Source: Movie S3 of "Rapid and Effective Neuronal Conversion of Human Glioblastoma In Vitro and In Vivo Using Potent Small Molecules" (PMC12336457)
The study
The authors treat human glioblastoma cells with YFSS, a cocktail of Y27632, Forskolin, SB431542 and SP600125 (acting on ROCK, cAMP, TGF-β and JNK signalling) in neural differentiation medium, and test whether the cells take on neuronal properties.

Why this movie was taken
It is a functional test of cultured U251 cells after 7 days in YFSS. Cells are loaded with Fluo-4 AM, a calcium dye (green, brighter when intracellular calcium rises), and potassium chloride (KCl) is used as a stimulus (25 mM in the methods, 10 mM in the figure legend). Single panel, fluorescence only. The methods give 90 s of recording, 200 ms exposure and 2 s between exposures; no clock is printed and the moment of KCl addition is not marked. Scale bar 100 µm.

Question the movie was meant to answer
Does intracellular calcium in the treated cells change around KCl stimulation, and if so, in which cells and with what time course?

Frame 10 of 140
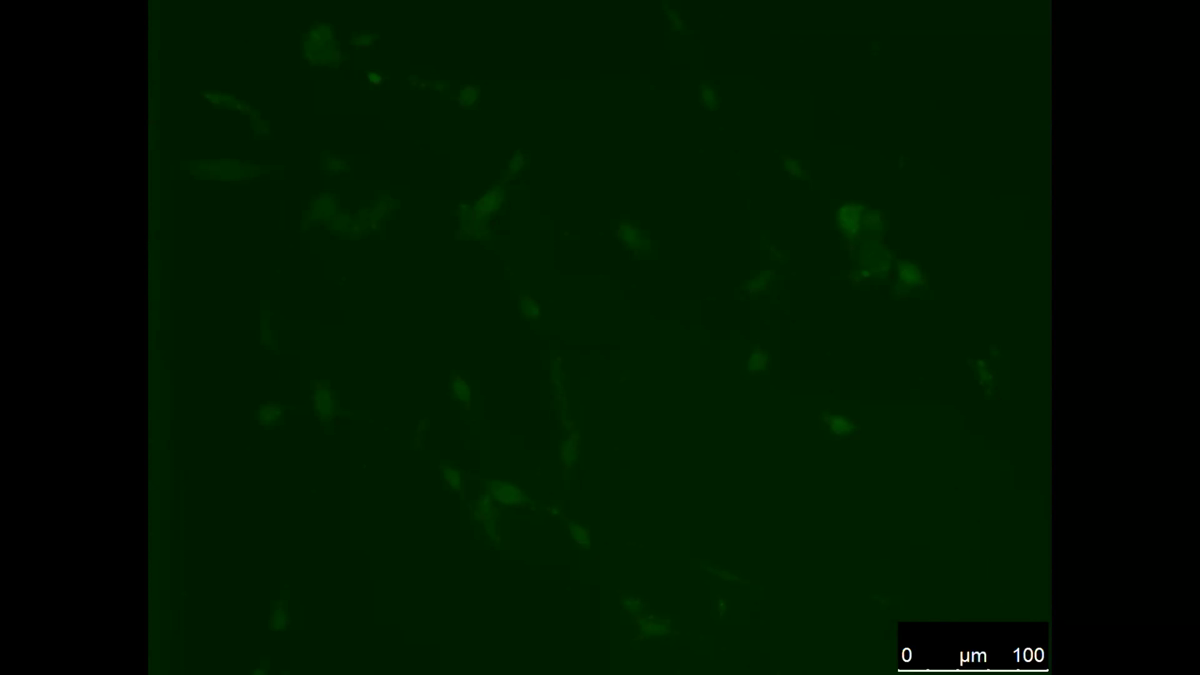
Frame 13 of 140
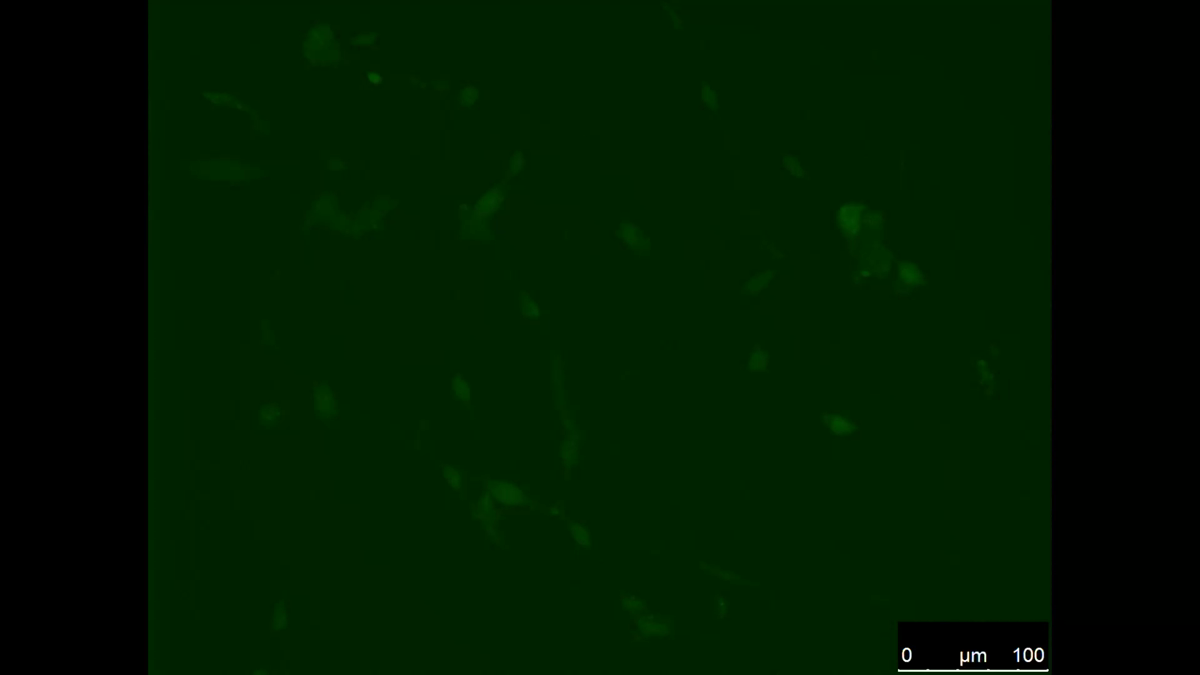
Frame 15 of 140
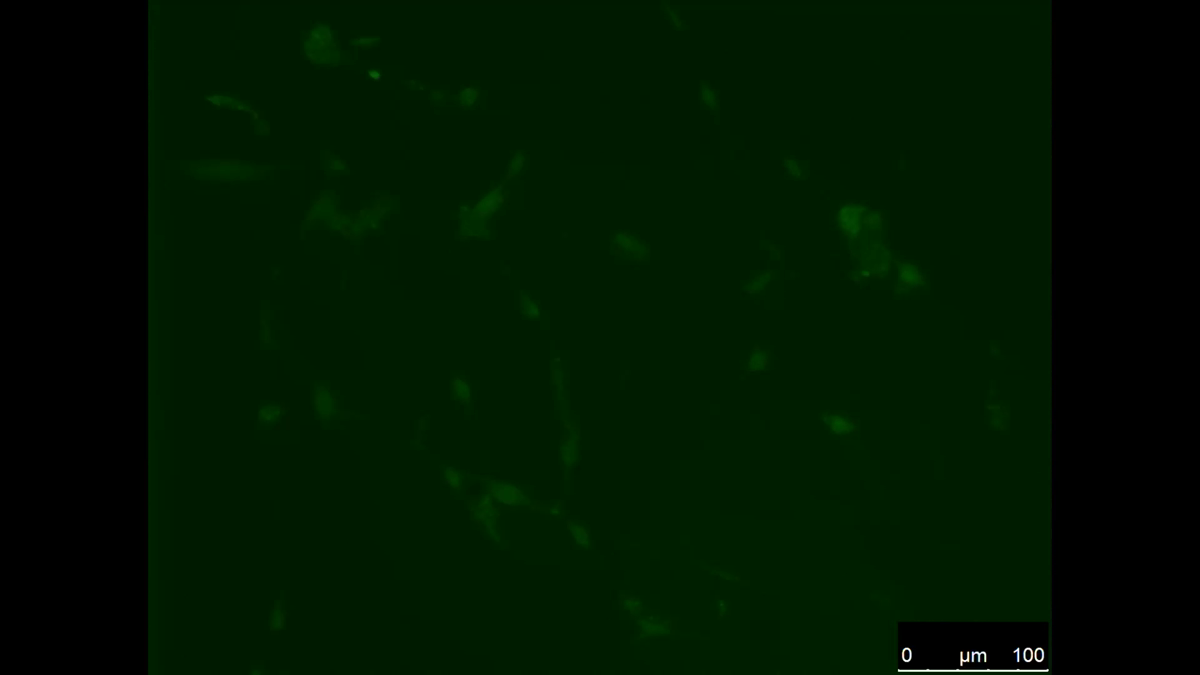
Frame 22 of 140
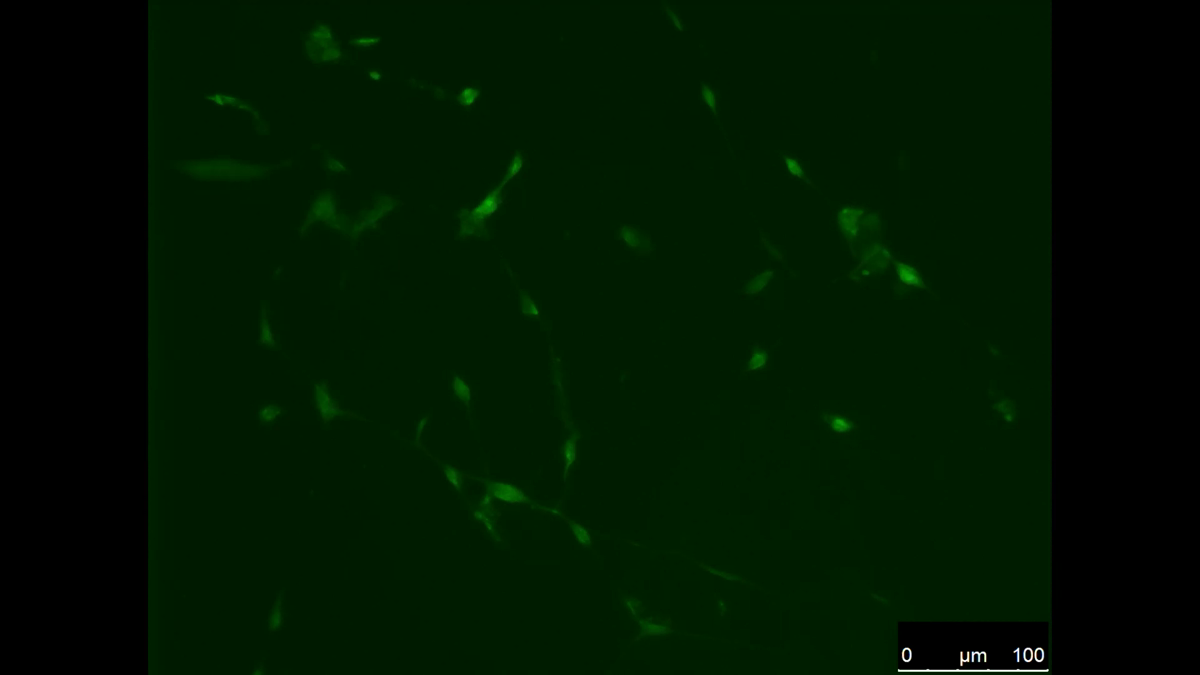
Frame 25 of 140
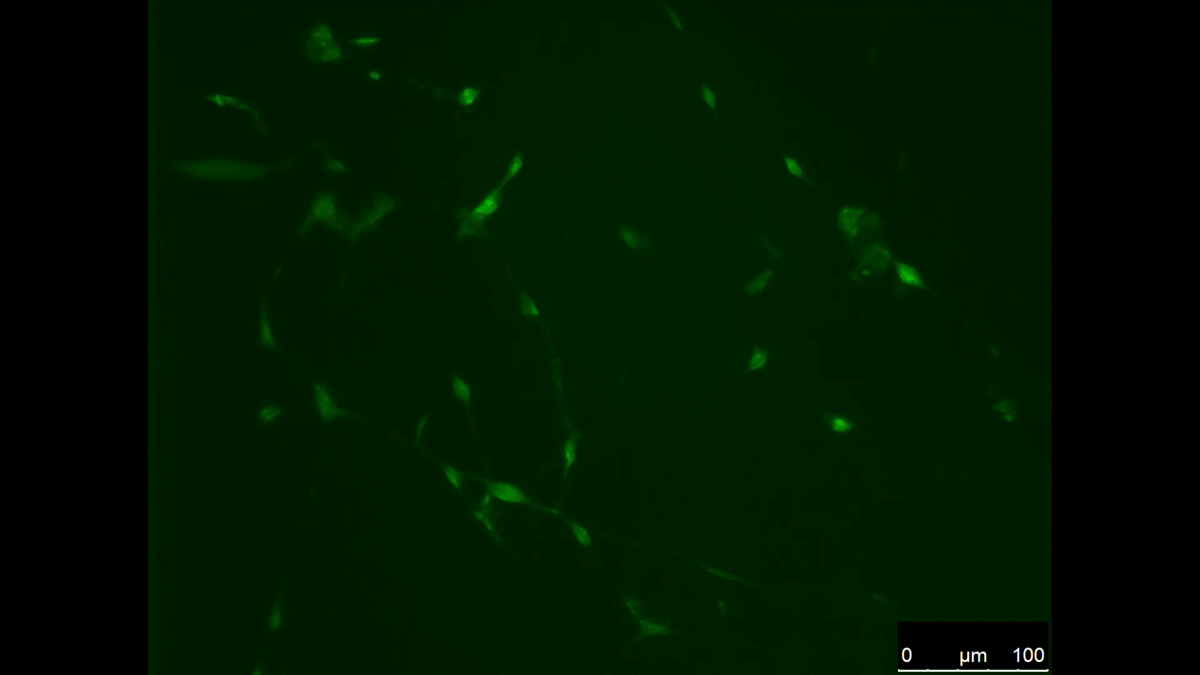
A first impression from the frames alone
Cells are displaced just before the shared calcium rise, so a mechanical or purinergic trigger competes with KCl. The right-edge cell shifts by about 25 µm and other loose cells move slightly at frames 15-16. The near-synchronous Fluo-4 rise begins at frame 17. Fluid addition is the likely cause of the shift, and it could deliver KCl. Flow, shear or stretch can also raise calcium in glial and glioma-type cells, directly or through released ATP and P2Y-driven store release. The slow climb of about 12 s followed by full decay fits such store release at least as well as voltage-gated entry. That would change what the assay says about neuronal function. The alternative trigger is inference; the order of events is seen.

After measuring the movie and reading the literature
Fluid jolt and calcium rise arrive almost together
In both calcium movies loose cells are pushed within about one camera exposure of a calcium rise seen in nearly every cell, probably because fluid was added, and without a plain-fluid control the movies cannot say whether potassium or the disturbance caused the rise.

Cells treated for a week with YFSS brighten in Fluo-4 around KCl addition, and the paper takes this as neuronal function. Are cells pushed just before the rise, and does that make a mechanical trigger a serious rival?

First, what is missing. No fluid-only addition, blocker, calcium-free or untreated-cell recording exists among the files, so cause and mechanism are untested. The order also came out weaker than claimed: when movement is first seen (frame 15), 9 of 29 objects are already brighter, and in the U87 movie movement and rise share one exposure.

What is seen is a coincidence. The loose object at the right edge jumps about 31 µm between frames 14 and 15 after near-stillness. Five of 29 measured objects move 2 px or more, 22 stay within 1 px, and the field does not shift. A brief whole-field light step comes just before. By frame 17 all 29 objects exceed 1.2 times baseline; 28 of 29 later exceed 1.5 times. The U87 movie repeats this: 9 of 29 windows move and 26 of 29 brighten at frame 31, with one window a floater. Fluid addition is the simplest inference for the movement.

Does movement drive calcium? Unmoved objects respond fully (22 of 22; 15 of 16 in U87), and displacement does not predict amplitude in either movie. Against this, moved cells start somewhat earlier on rank tests, and in U87 the early signal falls weakly with distance from a displaced cluster (p=0.11 and 0.058). Early arrival of KCl, shear or released ATP would each do this. Moved versus unmoved counts do not differ significantly. The climb lasts about 8 to 18 s depending on which of the paper's inconsistent time scales is used, so its shape cannot favour store release.

I put KCl as leading cause at about 60%, a large mechanical or purinergic contribution at about 30%. Handling-induced ATP release is a published caveat, the nearest known result; astrocytes respond to shear and U87 cells have Piezo1, but one astrocytoma line lacks P2 receptors.

The paper plots the rise and marks KCl (Fig. 1L-N); neither the passages read nor the supplement mentions displacement. What remains new is small: visible displacement coincides with the transient in two of two calcium movies of this paper. Adding the same volume of Tyrode's solution the same way would largely settle it.

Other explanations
(a) Shear/stretch or released-ATP/P2Y signalling as main trigger or large contributor: about 30%. FOR: flow visible in 2 of 2 calcium movies; weak early-onset and S2 distance trends above; mechanical ATP release and shear-evoked calcium are published for glial cells. AGAINST: no amplitude relation in 2 of 2 movies and no wave from the S3 displaced object; slow shear ramps gave only small responses in one astrocyte study. UNTESTED: receptors and released ATP in these cells. (b) Optical or focus artefact: about 2%; no whole-field shift, the light step reverses before the large rise, and 28 of 29 objects rise and then decay; apparent sharpening is partly codec, so a minor focus contribution is possible. (c) Calcium-driven contraction moves the cells: about 3%; 31 µm in one exposure, and in S2 a cluster relocates and a round cell detaches and drifts, which contraction would not produce. (d) Coincident spontaneous activity: about 2%; coincidence in 2 of 2 movies makes it unlikely. About 3% unassigned, including osmotic effects.

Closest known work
NEAREST, opened: PMC5610203, a review arguing that routine handling such as medium displacement and washing mechanically releases ATP and activates purinoceptors, listing astrocytes and astrocytoma cells, and calling for reinterpretation of culture data. Same: the caveat. Different: no KCl assay, no YFSS cells. LEFT AS NEW: only that visible displacement coincides with the transient in 2 of 2 calcium movies of this paper. Also opened: PMC5864927, fluid shear raises calcium in astrocytes, fast pulses more than slow ramps; PMC11167526, astrocytes respond to shear below 0.1 dyn/cm2 through Piezo1; PMC12400783, functional Piezo1 in U87-MG by hypotonic stress and Yoda1, not fluid addition; PMC5601250, ATP acts through P2Y receptors in human fetal astrocytes; PMC6843573, wild-type 1321N1 astrocytoma lacks functional P2 receptors, which counts against assuming P2Y competence; PMC7711227, merits and limits of high KCl. Abstract only: PMC2807438, ATP-evoked calcium in C6 glioma; PMC12839642, another glioma-to-neuron-like cocktail. Eleven searches or fewer in an open-access subset cannot exclude a closer paper.

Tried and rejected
Stage drift: rejected (<0.3 px). Strict displacement-before-calcium order: narrowed, since 9 of 29 objects are above 1.2x at the same exposure and S2 does not repeat it. Wave from the S3 right-edge object: not found (rho 0.02). Larger response in displaced cells: not found. Moved cells active first: rank correlations lean that way, Fisher tests do not (p=0.29 and 1.0; only 5 and 9 moved). Spatial gradient: S3 not significant (y rho 0.35, p=0.10); S2 20% time later to the right (rho 0.61, p=0.002) but half-rise not (0.34, p=0.12); distance from the S2 displaced cluster -0.31 and -0.36 (p=0.11, 0.058). Kinetics as evidence for store release: set aside, cadence and mixing unknown. Measurement limits: fixed windows confound moving objects; one S2 window is a floater; in S2, 4 of 29 windows already exceed 1.2x at frame 30 and 5 at frame 28, partly that floater and codec refresh; one S2 object moved beyond the search range, so its distance is not quoted. A check failed on an indexing error; the last part of a check ran out of memory, so S2's six-frame refresh comes from a check.

